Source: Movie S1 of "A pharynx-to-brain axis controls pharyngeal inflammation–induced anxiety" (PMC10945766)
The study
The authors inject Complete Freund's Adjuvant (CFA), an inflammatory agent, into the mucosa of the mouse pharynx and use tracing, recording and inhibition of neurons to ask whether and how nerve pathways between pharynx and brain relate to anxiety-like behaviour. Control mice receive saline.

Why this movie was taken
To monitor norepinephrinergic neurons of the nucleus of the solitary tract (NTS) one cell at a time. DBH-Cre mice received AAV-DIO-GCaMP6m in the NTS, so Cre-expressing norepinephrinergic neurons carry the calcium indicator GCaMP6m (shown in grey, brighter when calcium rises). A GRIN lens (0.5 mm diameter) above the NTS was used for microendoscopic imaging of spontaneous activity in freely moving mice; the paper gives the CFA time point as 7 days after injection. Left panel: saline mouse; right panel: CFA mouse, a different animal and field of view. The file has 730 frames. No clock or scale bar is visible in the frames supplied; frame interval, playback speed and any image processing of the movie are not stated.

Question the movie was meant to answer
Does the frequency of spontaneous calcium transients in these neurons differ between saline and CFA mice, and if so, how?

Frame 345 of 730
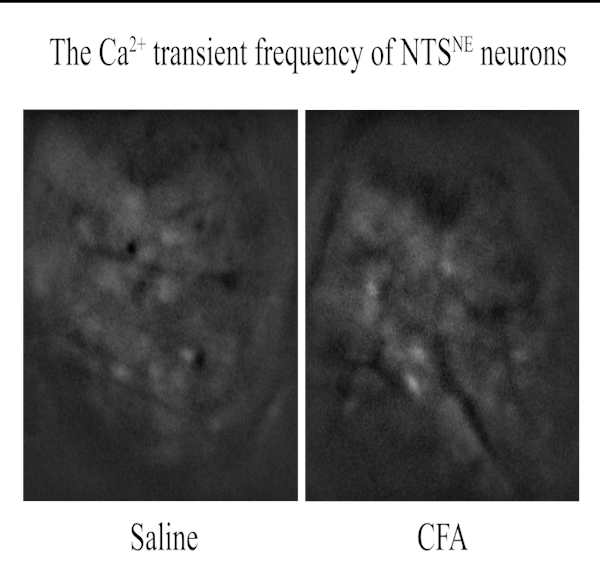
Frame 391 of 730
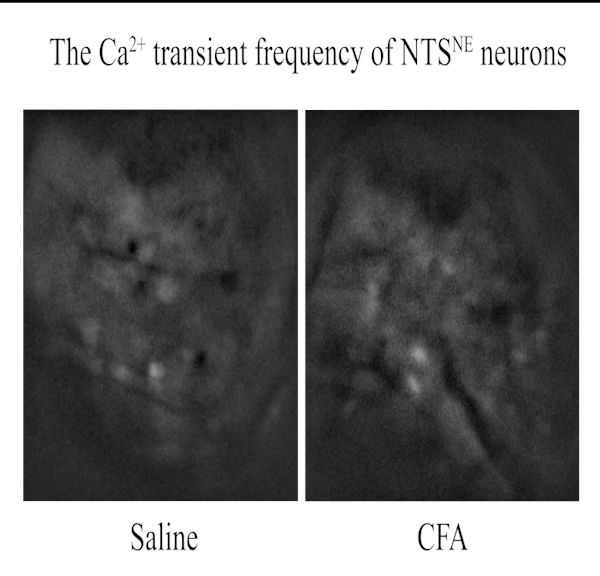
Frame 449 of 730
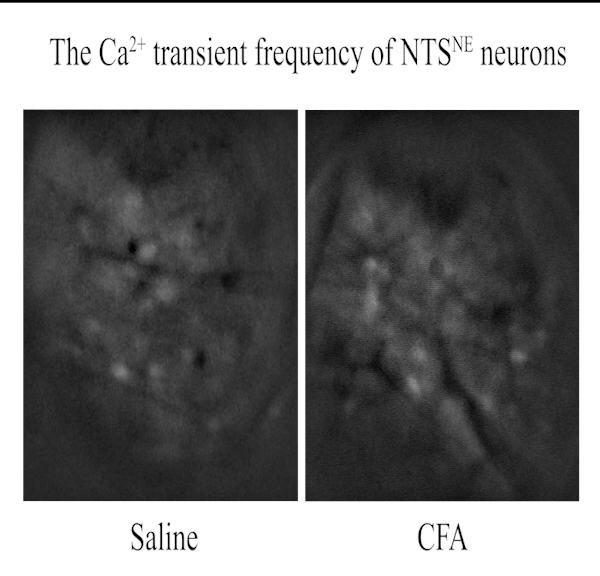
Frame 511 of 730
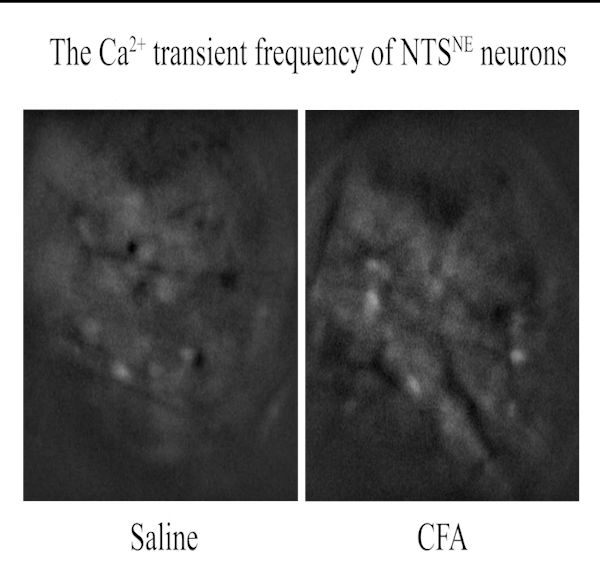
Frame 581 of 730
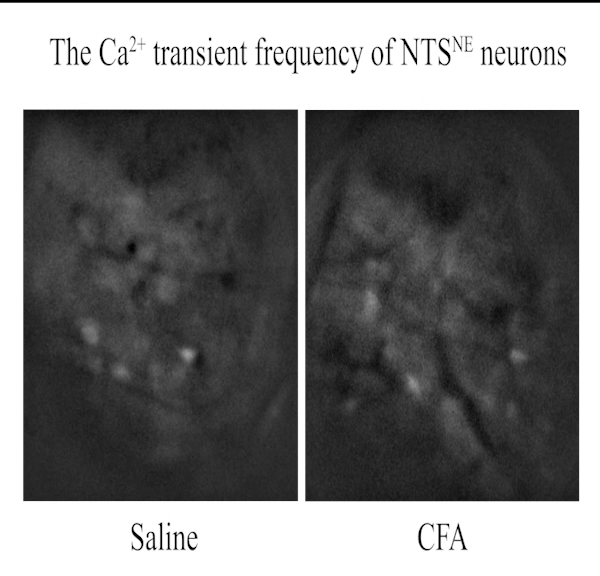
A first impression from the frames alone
CFA neurons hold calcium high for longer rather than producing more events. Seen: several CFA somata stay bright through many successive frames (the adjoining soma about 345-417, the soma across the vessel and lower patch about 449-562), while saline cells mostly rise and fall discretely. The notes' counts give 23 CFA and 30 saline events, with median half-height widths of about 52 and 30 frames. Inference: inflammation might shift cells from brief bursts to sustained firing, or slow clearance; a frequency measure would miss this. Slow drift in focus is a real rival, because fine lines and vessel edges also sharpen in the CFA field around frames 458-541. One animal each and equal playback rate are assumed.

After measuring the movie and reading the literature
Long CFA calcium events, exaggerated by slow playback
A few neurons in the one filmed inflamed mouse do stay bright for longer than those in the one control mouse, but blended filler frames make that half of the movie look about a quarter slower, typical events are then equally long, and one mouse per group cannot show that inflammation is the cause.

Whether inflammation prolongs calcium events cannot be tested here: there is one CFA mouse and one saline mouse, and no other movie of these cells. What can be tested is whether the CFA events are longer, and whether playback or motion makes them so.

The plateaus are real signals. The adjoining soma stays above half height for 110 file frames, and the soma across the vessel and two parts of the elongated patch for about 150. Simulated image shifts of half a pixel change these cells by at most 2 grey levels, and a 10% contrast change by at most 5, against rises of 44-71. Saline tissue varies in contrast by a similar amount. In-plane motion and contrast are therefore rejected as the main cause; axial movement is untested.

Equal playback, which the first reader assumed, is not supported. One CFA frame in five is an even blend of its neighbours (73 blends, 69 of 72 spacings exactly five); the saline panel has none. In Movie S2 the blends are on the saline side. The supplement gives one acquisition rate, 20 Hz, down-sampled twofold, so the CFA clip is probably stretched by a quarter. The rate of each exported clip is not stated, so this is inferred.

With blended frames deleted, typical events are equally long: ratio 0.99 over 43 CFA and 74 saline events. Larger events remain longer: 1.46 above 15 grey levels and 1.39 above 25 (15 vs 25 events). Five of 27 CFA events above 15 levels outlast every one of 49 saline events, four of them in frames 440-575. Without that period the ratio above 25 levels is still 1.39 on nine events, but 1.19 and not significant above 15. Before frame 430, signal persistence is alike in both mice (corrected 1.04). When the threshold includes faint events, no CFA event exceeds the longest saline one.

So the reader's title is partly right for a few cells, and overstated by playback. The shared timing suggests one common episode, which would make these events non-independent; this is inference. Sustained firing and slow clearance are not separated: within one saline neuron decay generally lengthens with event size.

The paper plots only frequency, higher in CFA (Fig. 3I), as do Figs. 5J and S16C. The nearest outside work shows sustained and phasic modes in overlapping NTS neurons during feeding. What is left as new is a longer width of larger events in one inflamed mouse. Widths measured in the untouched recordings, mouse by mouse, would decide.

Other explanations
A) Inflammation lengthens large bursts. For: 1.39x above 25 levels with blends deleted (15 vs 25 events, 12 vs 15 ROIs), still 1.39x outside 440-575 (9 events, 6 ROIs). Against: 0.99 over all events; 1.04 persistence before frame 430; one mouse per group. About 20%.
B) Slower calcium clearance. For: clean decay 1.36x at x0.8. Against: cell-level p 0.43; in saline cell 0 tau generally rises with event size (44 levels 9; 62, 14; 76, 12; 95, 16; 145, 19), so a long decay may reflect burst size. About 5%.
C) In-plane motion or contrast/focus artefact. For: patches and soma across vessel correlate 0.64-0.68 with vessel contrast and -0.66 to -0.69 with displacement. Against: a 0.5 px shift gives at most 2.1 levels and a 10% contrast change at most 4.9, against rises of 44-71; saline shows similar contrast variation (CV 3.3% vs 3.5%) and shifts of 0.2 px. My first draft gave this too much weight. Axial movement bringing other cells into focus is not tested. About 3%.
D) Playback alone. Against: deblended ratios above. About 5%.
E) A brain-wide or behavioural state during 440-575: fits shared timing; behaviour is not shown, so untested; part of the best account.

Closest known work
Nearest: PMC10945766 (source, opened): same cells, inflammation raises event frequency; duration not reported. Left as new: only a longer width of larger events, in one mouse.
PMC10700140 (opened): caudal NTS PRLH neurons, highly overlapping with TH/DBH neurons, show sustained responses to gut signals and phasic ones during eating. Same: sustained versus phasic modes. Differs: feeding, no inflammation.
PMC11017743 (opened): CFA raises spontaneous calcium transients in DRG neurons; GCaMP6 saturation hides burst spike counts. Passages read give no width comparison.
PMC11452489 (opened): plateau depolarizations and calcium transients in culture; no inflammation.
PMC11254774 (opened; search words GCaMP, calcium imaging, sustained, duration gave no match): Dbh+ NTS neurons in airway allergy.
PMC12019601 (abstract only): vagal neuron responses to cytokines.

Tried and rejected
Changed on re-check: my first conclusion (mainly retiming plus a tissue shift) was too strong; deleting blends and simulating shifts went against it.
Frames 440-575 as special: leaving out any other window of that length gives ratios 1.39-1.75; the 440 window is at the minimum, shared by about 18% of windows, so its removal effect is not distinctive.
Adjoining soma as independent of background: only of vessel contrast (r -0.12); it correlates 0.60 with dx and 0.74 with the second non-cell component, possibly its own scattered light.
Regression on non-cell components: corrected ratio 0.98, not relied on, since they explain a median 55% (saline) and 69% (CFA) of cell variance and may contain cell light.
Repeated or spliced frames: none. Brightness drift: CFA mean 50.0-50.5.
Event counts (43 CFA, 74 saline) run opposite to the paper's frequency result; not claimed, as threshold, noise and overlap differ.
First kinetics script failed.

